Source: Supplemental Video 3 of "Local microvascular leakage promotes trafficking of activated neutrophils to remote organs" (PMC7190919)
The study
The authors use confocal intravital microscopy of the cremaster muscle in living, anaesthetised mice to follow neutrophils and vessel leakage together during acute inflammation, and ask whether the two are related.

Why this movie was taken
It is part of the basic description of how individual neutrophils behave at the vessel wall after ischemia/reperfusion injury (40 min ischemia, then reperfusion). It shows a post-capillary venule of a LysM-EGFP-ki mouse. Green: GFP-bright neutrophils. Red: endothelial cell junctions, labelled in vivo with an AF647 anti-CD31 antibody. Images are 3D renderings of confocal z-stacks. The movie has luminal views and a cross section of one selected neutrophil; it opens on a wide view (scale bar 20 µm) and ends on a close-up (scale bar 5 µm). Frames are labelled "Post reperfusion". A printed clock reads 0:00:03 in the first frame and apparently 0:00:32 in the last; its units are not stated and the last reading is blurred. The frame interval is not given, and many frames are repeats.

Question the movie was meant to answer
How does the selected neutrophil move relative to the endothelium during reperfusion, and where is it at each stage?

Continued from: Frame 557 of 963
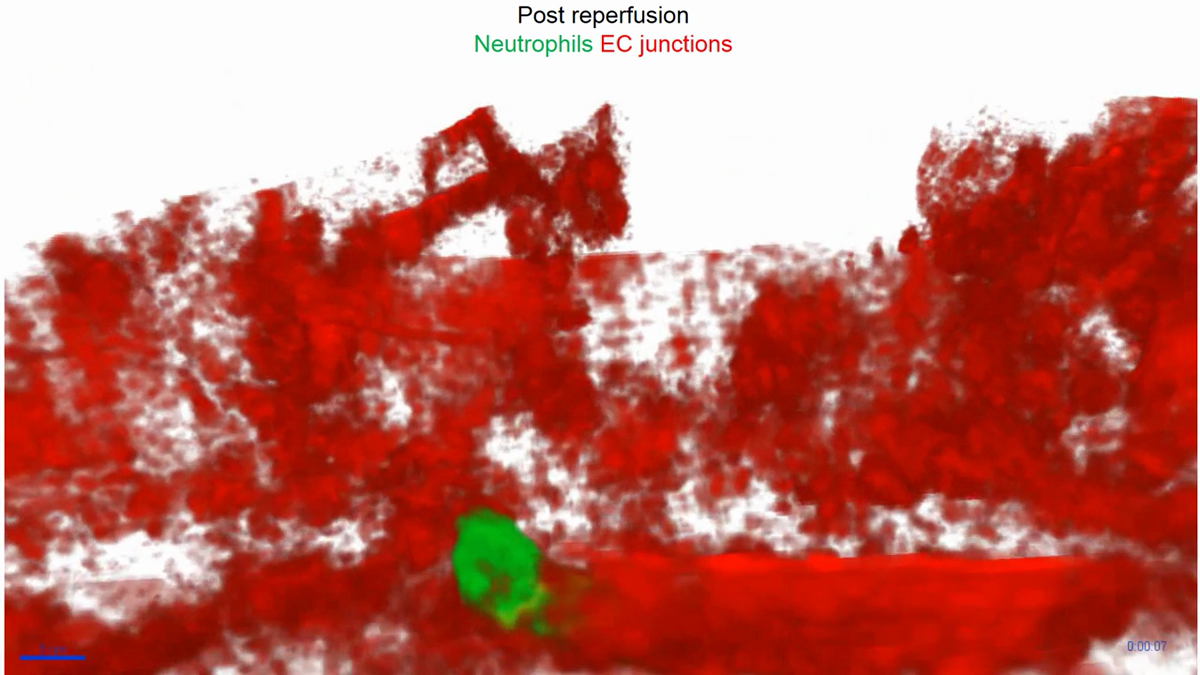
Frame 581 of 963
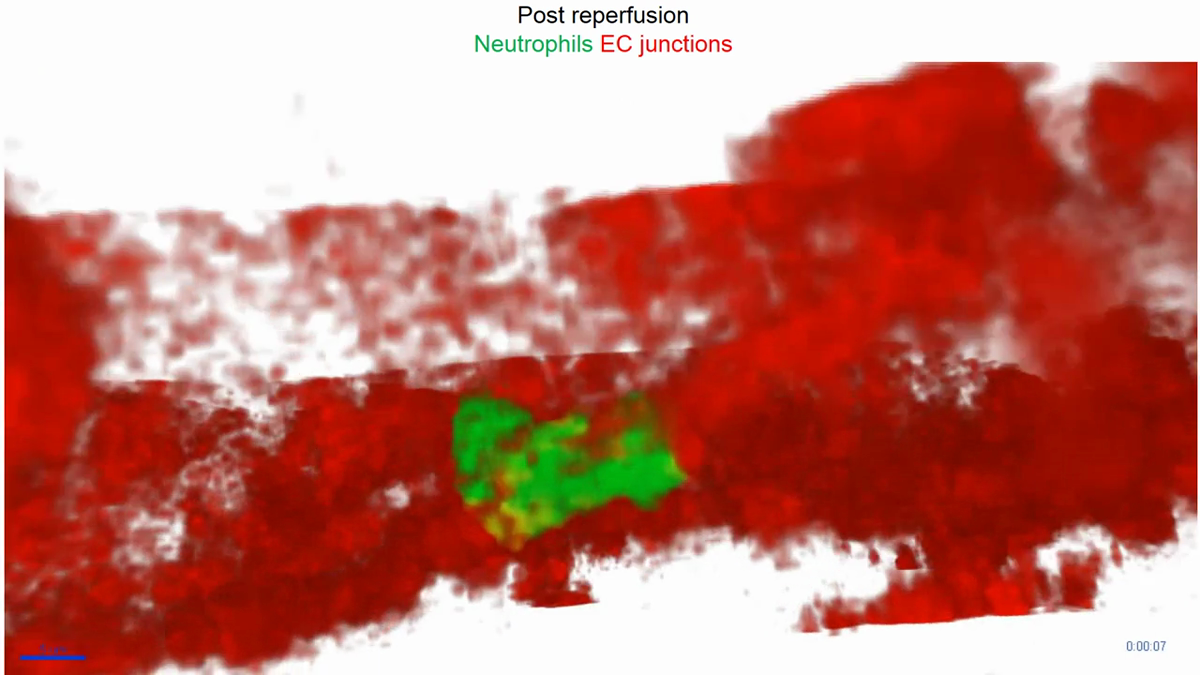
The neutrophil has not moved and remains partway through the endothelium, with the clock still at 0:00:07. As the view swings past edge-on, probably to the tissue side of the wall, the cell's two parts largely exchange their relation to CD31. Patchy CD31 now crosses the rounded end, which was bare from the lumen, while the elongated part reappears, and its far end is now among the least covered regions.

This is stronger evidence for a luminal rear and sub-endothelial front than the luminal views alone, because a cell lying wholly on one side should not show this reversal. The rear is still only partly veiled, so patchy labelling leaves some doubt.

GFP and CD31 overlap most along the cell's lower margin, between the two parts, perhaps where endothelium wraps the cell near the pore. The front extends about 10 µm beyond the rear, roughly parallel to the wall. It may be crawling beneath the endothelium, where pericytes and basement membrane often delay neutrophils in other venules.

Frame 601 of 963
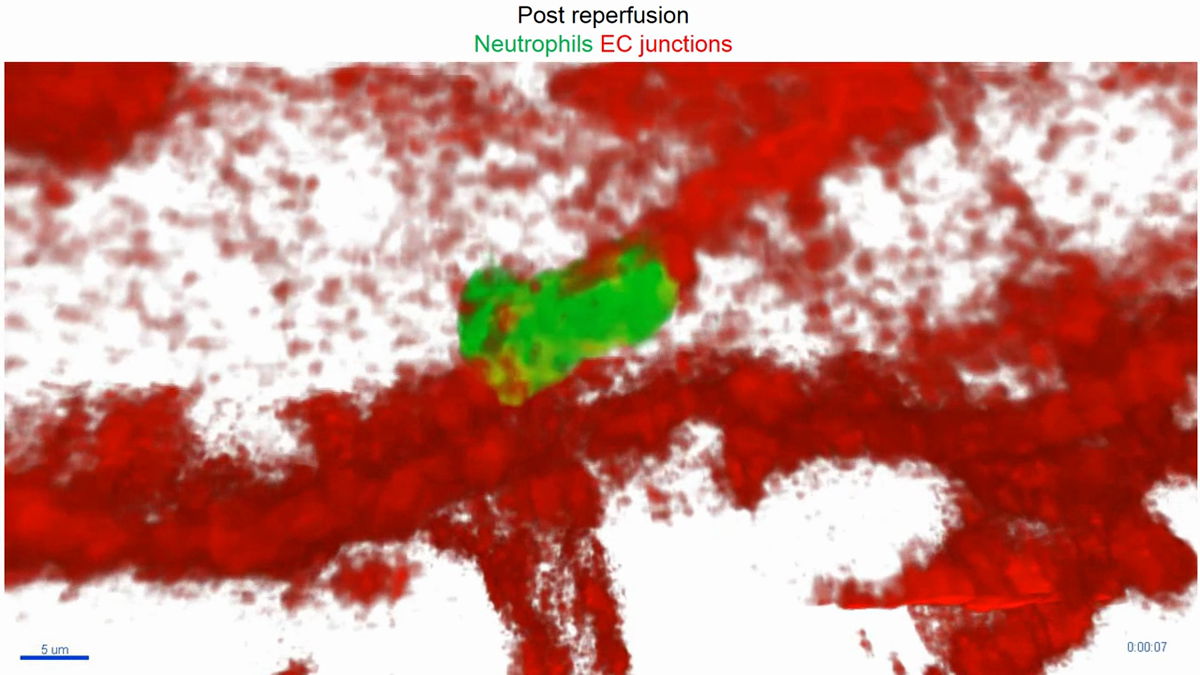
The neutrophil has not moved: the clock still reads 0:00:07 and the cell is still about 16 µm long. The view has swung farther round to what is probably the tissue side, and the cell now reads more clearly as spanning the endothelium. Most of the elongated front lies bare over a sparsely labelled CD31 sheet, as expected for a sub-endothelial part. A patchy CD31 streak crosses the cell close to its rounded rear, perhaps the pore margin looping around it, although the rear is still only partly veiled.

The front's far end meets a CD31-rich border, probably the one leading toward the side wall, and some CD31 overlaps its edge there. The front has therefore probably crept beneath that junction, keeping close to the endothelium instead of heading into the tissue.

The pale areas between borders are not leaks: in endothelium generally, CD31 is concentrated at junctions, so the rest of each cell labels weakly when seen face-on.

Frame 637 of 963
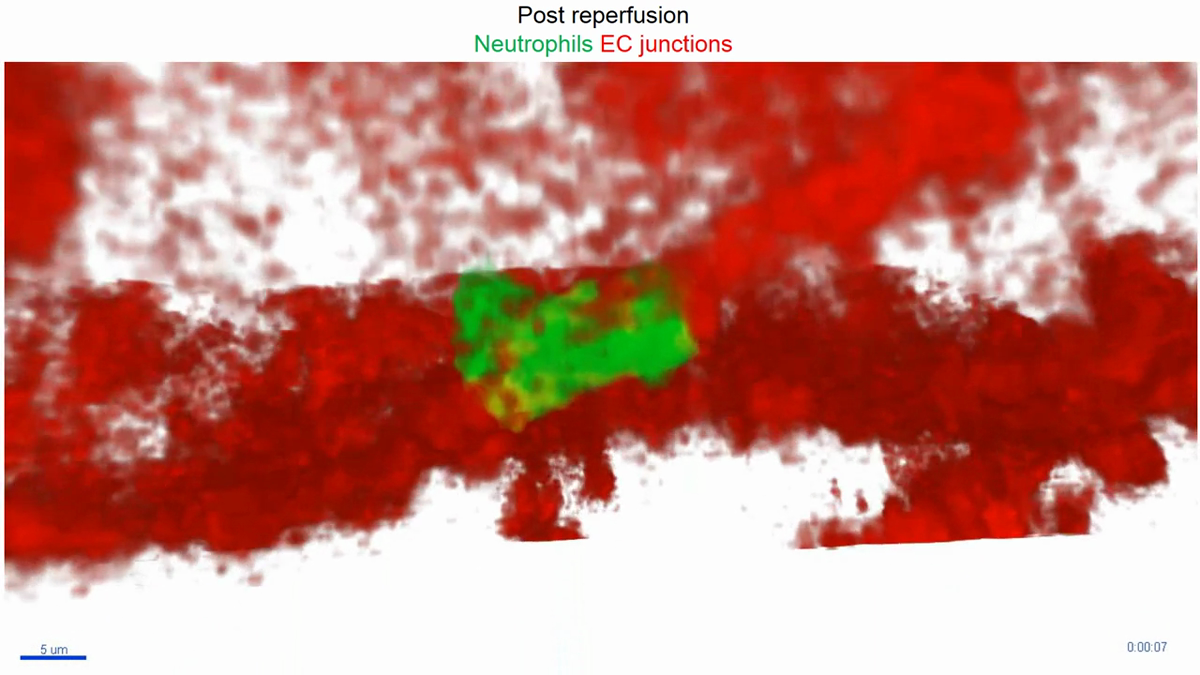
The neutrophil has not moved and remains partway through the endothelium, with the clock still at 0:00:07. After a pause, the view tilts back toward edge-on, so the cell's slightly longer and deeper outline is not further spreading.

This angle gives mixed support for the straddling reading. The CD31 streak near the rounded rear and the GFP–CD31 overlap along the lower margin both persist, so endothelium probably does wrap the cell near the pore. The front's far end stays largely bare, as expected if it lies beneath the endothelium, but CD31 now covers more of its upper edge, next to the border leading toward the side wall. The front may be pressed closely under that junction, though layers of wall also stack up along this line of sight and could produce the same overlap.

No part of the cell separates from the wall into the tissue, and none is seen returning to the lumen. Only the cross section can place each part securely.

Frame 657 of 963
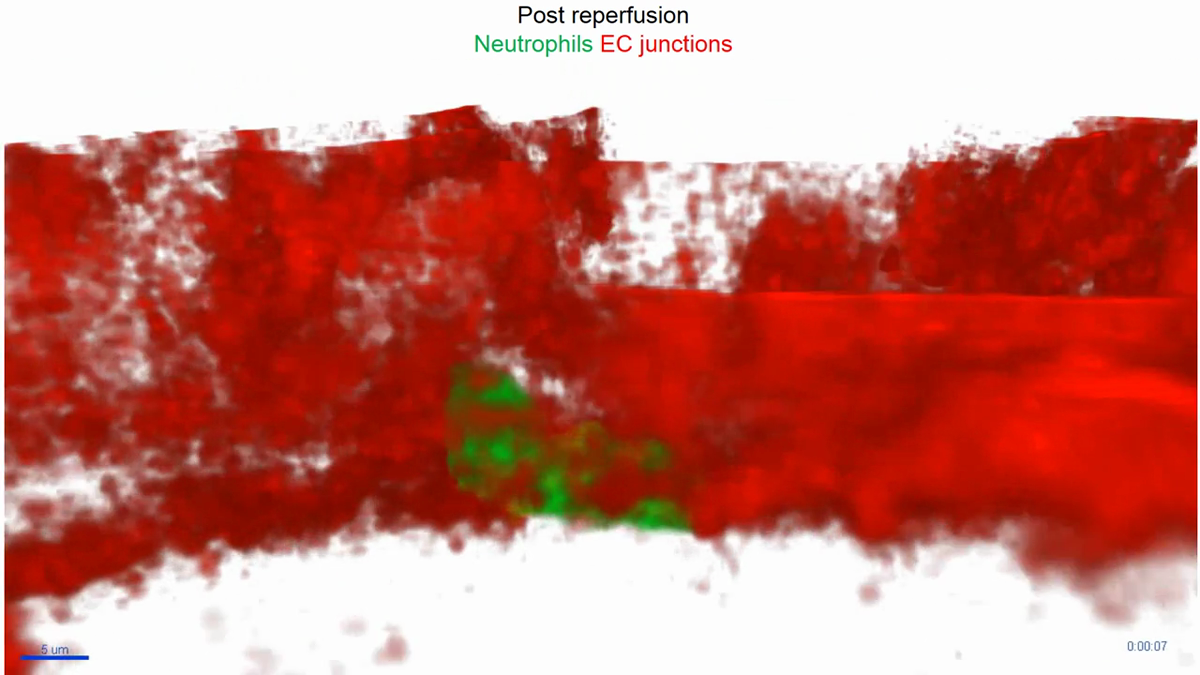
The neutrophil has not moved and still appears to span the endothelium, with the clock at 0:00:07. The view tips through edge-on, bringing a nearer stretch of CD31-labelled wall in front of the cell, so its break-up into patches is masking, not fragmentation or retraction.

Seen along the wall, the cell has two levels. If the straight-cut upper edge is the lumen-facing side and the ragged lower edge is the venule's outer face, as the earlier trough shape suggests, the rounded rear rises several micrometres toward the lumen. The elongated front hugs the outer face, with a bare strip flush with the last CD31 signal. That fits a front spread beneath the endothelium, probably still confined by the unlabelled pericytes and basement membrane, since no process projects beyond it.

CD31 now veils parts of both rear and front, so coverage alone no longer separates them. The stepped shape supports straddling, but a cross section is still needed.

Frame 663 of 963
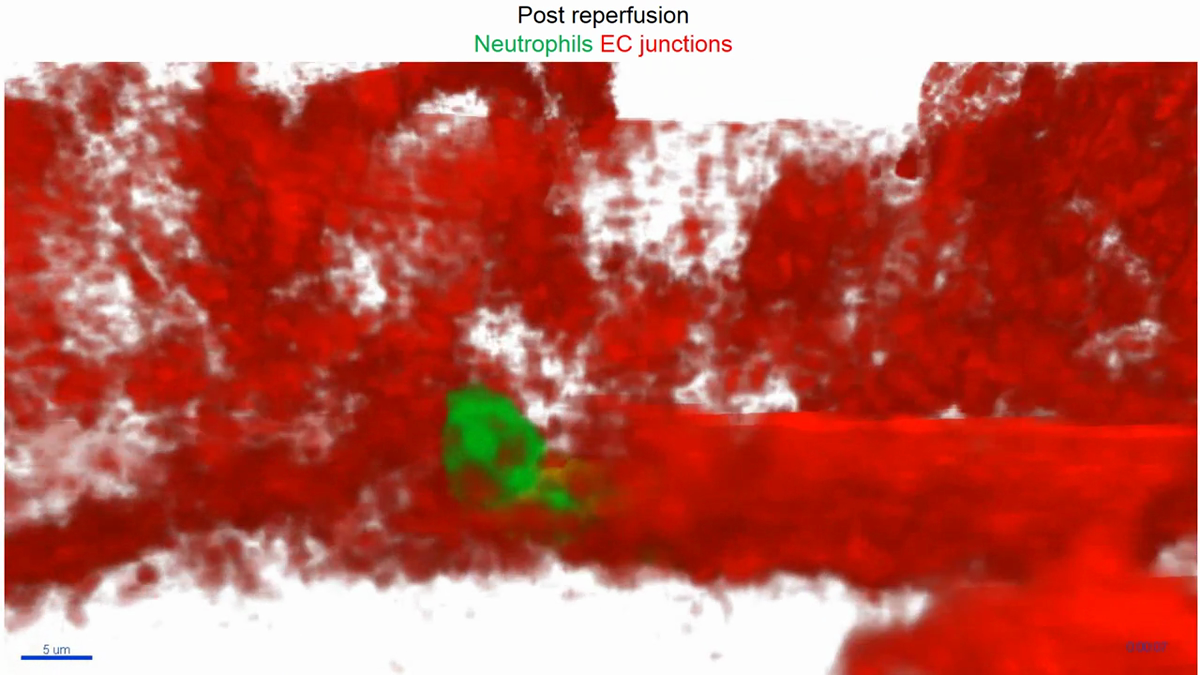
The neutrophil has not moved or withdrawn its front; the clock still reads 0:00:07 and the view is tipping back from edge-on toward the lumen. The rounded rear, about 7 by 8–9 µm, emerges first, with only patches of CD31 left over it. That fits a rear standing up into the lumen, above the level of the nearer wall.

The front tells less at this angle. The straight-cut wall stands between us and the elongated part, so the strip that lay flush with the outer face disappears within a few degrees of tilt and only a short, tapering stub remains beyond the rear. A luminal front would be hidden just as well, so its concealment cannot be counted as endothelium draped over it, and the taper is masking, not a measured waist.

GFP and CD31 overlap where the stub leaves the rear. This is about where the entry pore was seen, so endothelium probably grips the cell there, although the overlying wall could add to the mixture.

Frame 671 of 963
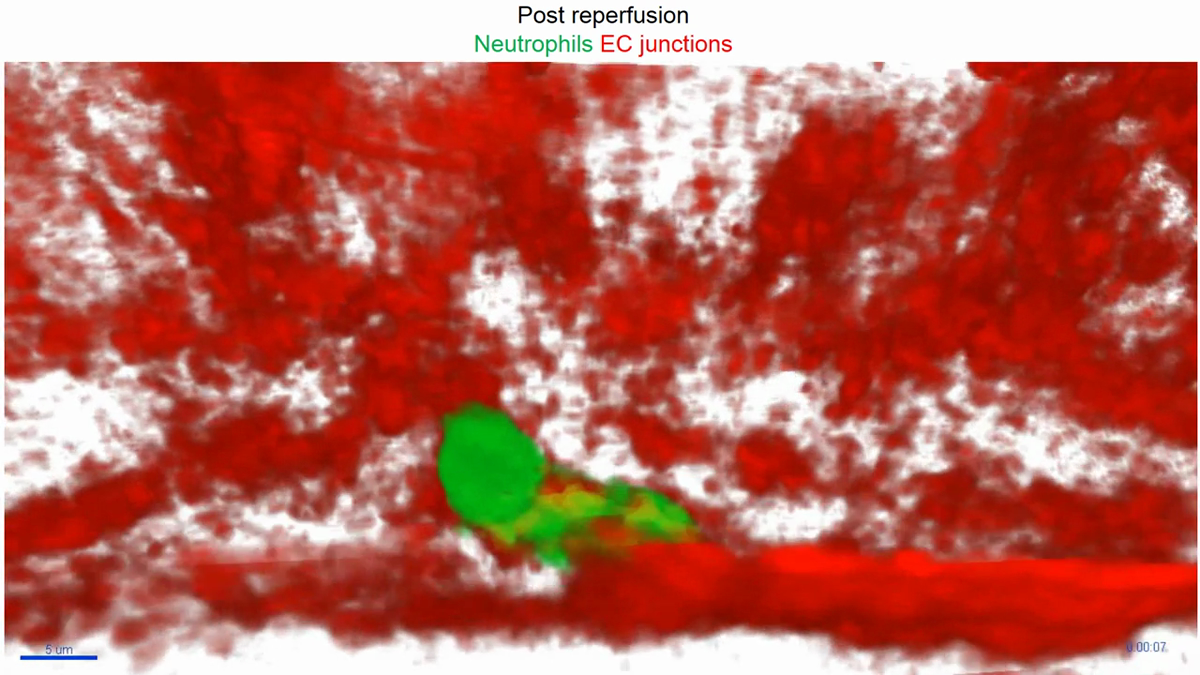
The neutrophil has not moved and still appears to span the endothelium; the clock still reads 0:00:07. As the view tips back toward the lumen, the straight-cut wall drops away from in front of the cell and uncovers the elongated front from its rear end outward, so this is not a new extension. The cell is again about 16 µm long.

With that wall mostly cleared, CD31 still overlaps the front in patches that begin right at the edge of the rounded rear, while the rear itself is smooth and bare. This fits endothelium draped over a sub-endothelial front, with the pore margin probably where the two parts meet.

Bare GFP patches remain at the far end and on the lower margin near the rear. They may show where endothelium is stretched thin or parted over the front; neither clearly rises into the lumen as a re-entering process would.

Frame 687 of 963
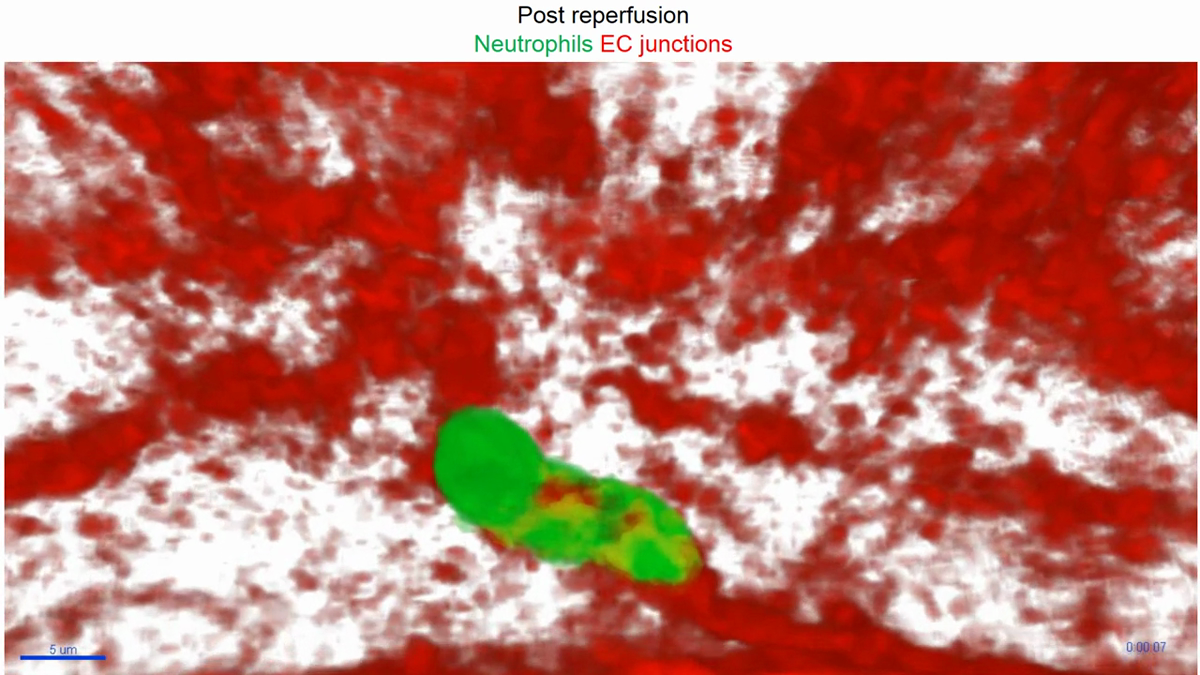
The neutrophil has not moved and remains partway through the endothelium, with the clock still at 0:00:07. The view returns toward the lumen and clears the nearer wall from in front of the cell, so its fuller front is not new spreading.

With that wall gone, CD31 still crosses the elongated part in the same patches, beginning at the edge of the bare rear. They therefore probably belong to endothelium stretched over the front, which makes the luminal-rear, sub-endothelial-front reading firmer. The rear meets the tributary-side border, and the far end points straight into the border running to the side wall. The cell thus lies along the junctional line, as expected if it entered between endothelial cells and crept beneath their contact.

The far end again shows a bare GFP patch, about 3 µm across and partly ringed by CD31. The tissue-side views placed this end along the outer face of the wall, and the border was unbroken here before the cell came, so the front has probably spread the junction above it. Nothing protrudes into the lumen there, so the patch is not evidence of re-entry.

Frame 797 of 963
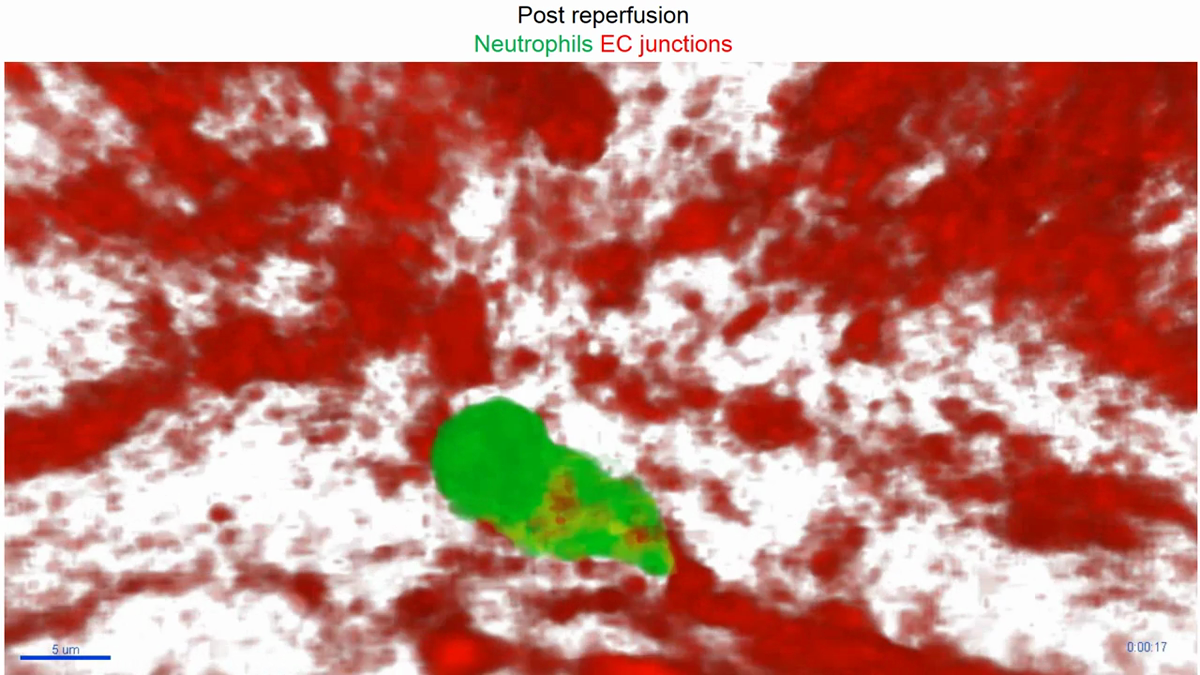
The neutrophil goes deeper, reverses its passage, then starts across again, apparently through the same junction. At about 0:00:08 its luminal dome has flattened into a broad body about 17 by 8 µm with CD31 patches over much of it, so most, perhaps all, of the cell was beneath the endothelium, though one end stayed bare. By 0:00:09 a bare rounded end has re-formed at the original site. The dome grows as the covered part shrinks, most sharply between 0:00:11 and 0:00:13, leaving a compact, bare body of about 9 µm, as expected of a cell back in the lumen. Small CD31-overlaid spurs reach out at 0:00:14 and 0:00:16, with a rounded cell between, before a long, tapered one extends along the border toward the side wall at 0:00:17.

The cell probably pulled its sub-endothelial part back by actomyosin contraction, then kept probing while anchored near the pore, which may stay permissive. In other post-ischemic venules, neutrophil elastase cleaves endothelial JAM-C and this favours reverse passage (PMC4504024); nothing here reports JAM-C. Companion reperfusion movies took a stack about once a minute, and this clock advances one unit per stack, so its units are probably minutes.

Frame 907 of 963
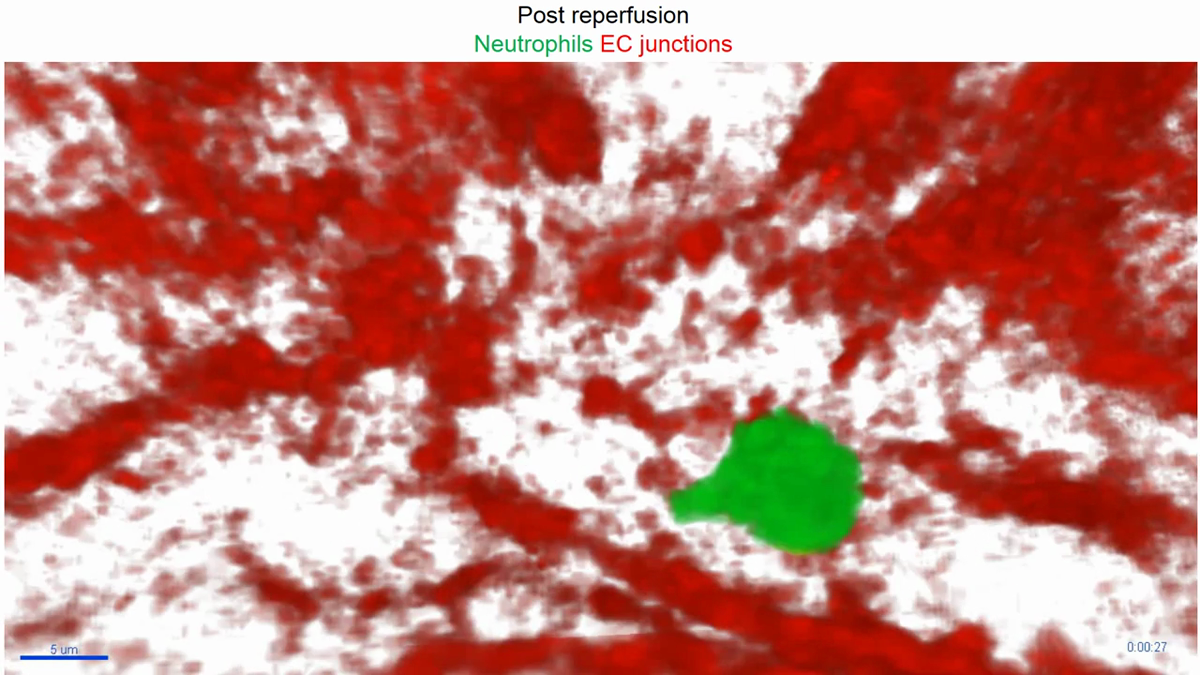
The neutrophil gives up its second crossing, returns to the lumen and leaves the junction. By about 0:00:18 the CD31-overlaid front has gone, leaving a rounded, mostly bare cell 8–9 µm across. It then shifts along the wall, still joined at 0:00:21–0:00:22 to the original border by a short tail that overlaps CD31, probably the last part freed from the pore. Once the tail lets go, the cell makes its largest step, about 7 µm by 0:00:23, and by 0:00:24–0:00:25 it is roughly 18–20 µm from where it started.

The authors label the whole sequence reverse transendothelial migration. Related work keeps that term for cells that first fully breach the endothelium, and calls a pushed-in, withdrawn protrusion aborted transmigration (PMC6303217). By that rule this second attempt looks aborted, and only the earlier deep stage could qualify.

Staying close to the wall suggests luminal crawling, although flow could assist the release. At 0:00:27 the body has slipped back about 3 µm and a bare 3–4 µm process points toward the old site: either a uropod or a new protrusion. The vacated border now looks almost continuous, without the earlier 2–3 µm opening, so the endothelium has probably closed the pore, though only a plasma tracer could show whether it is leak-tight.

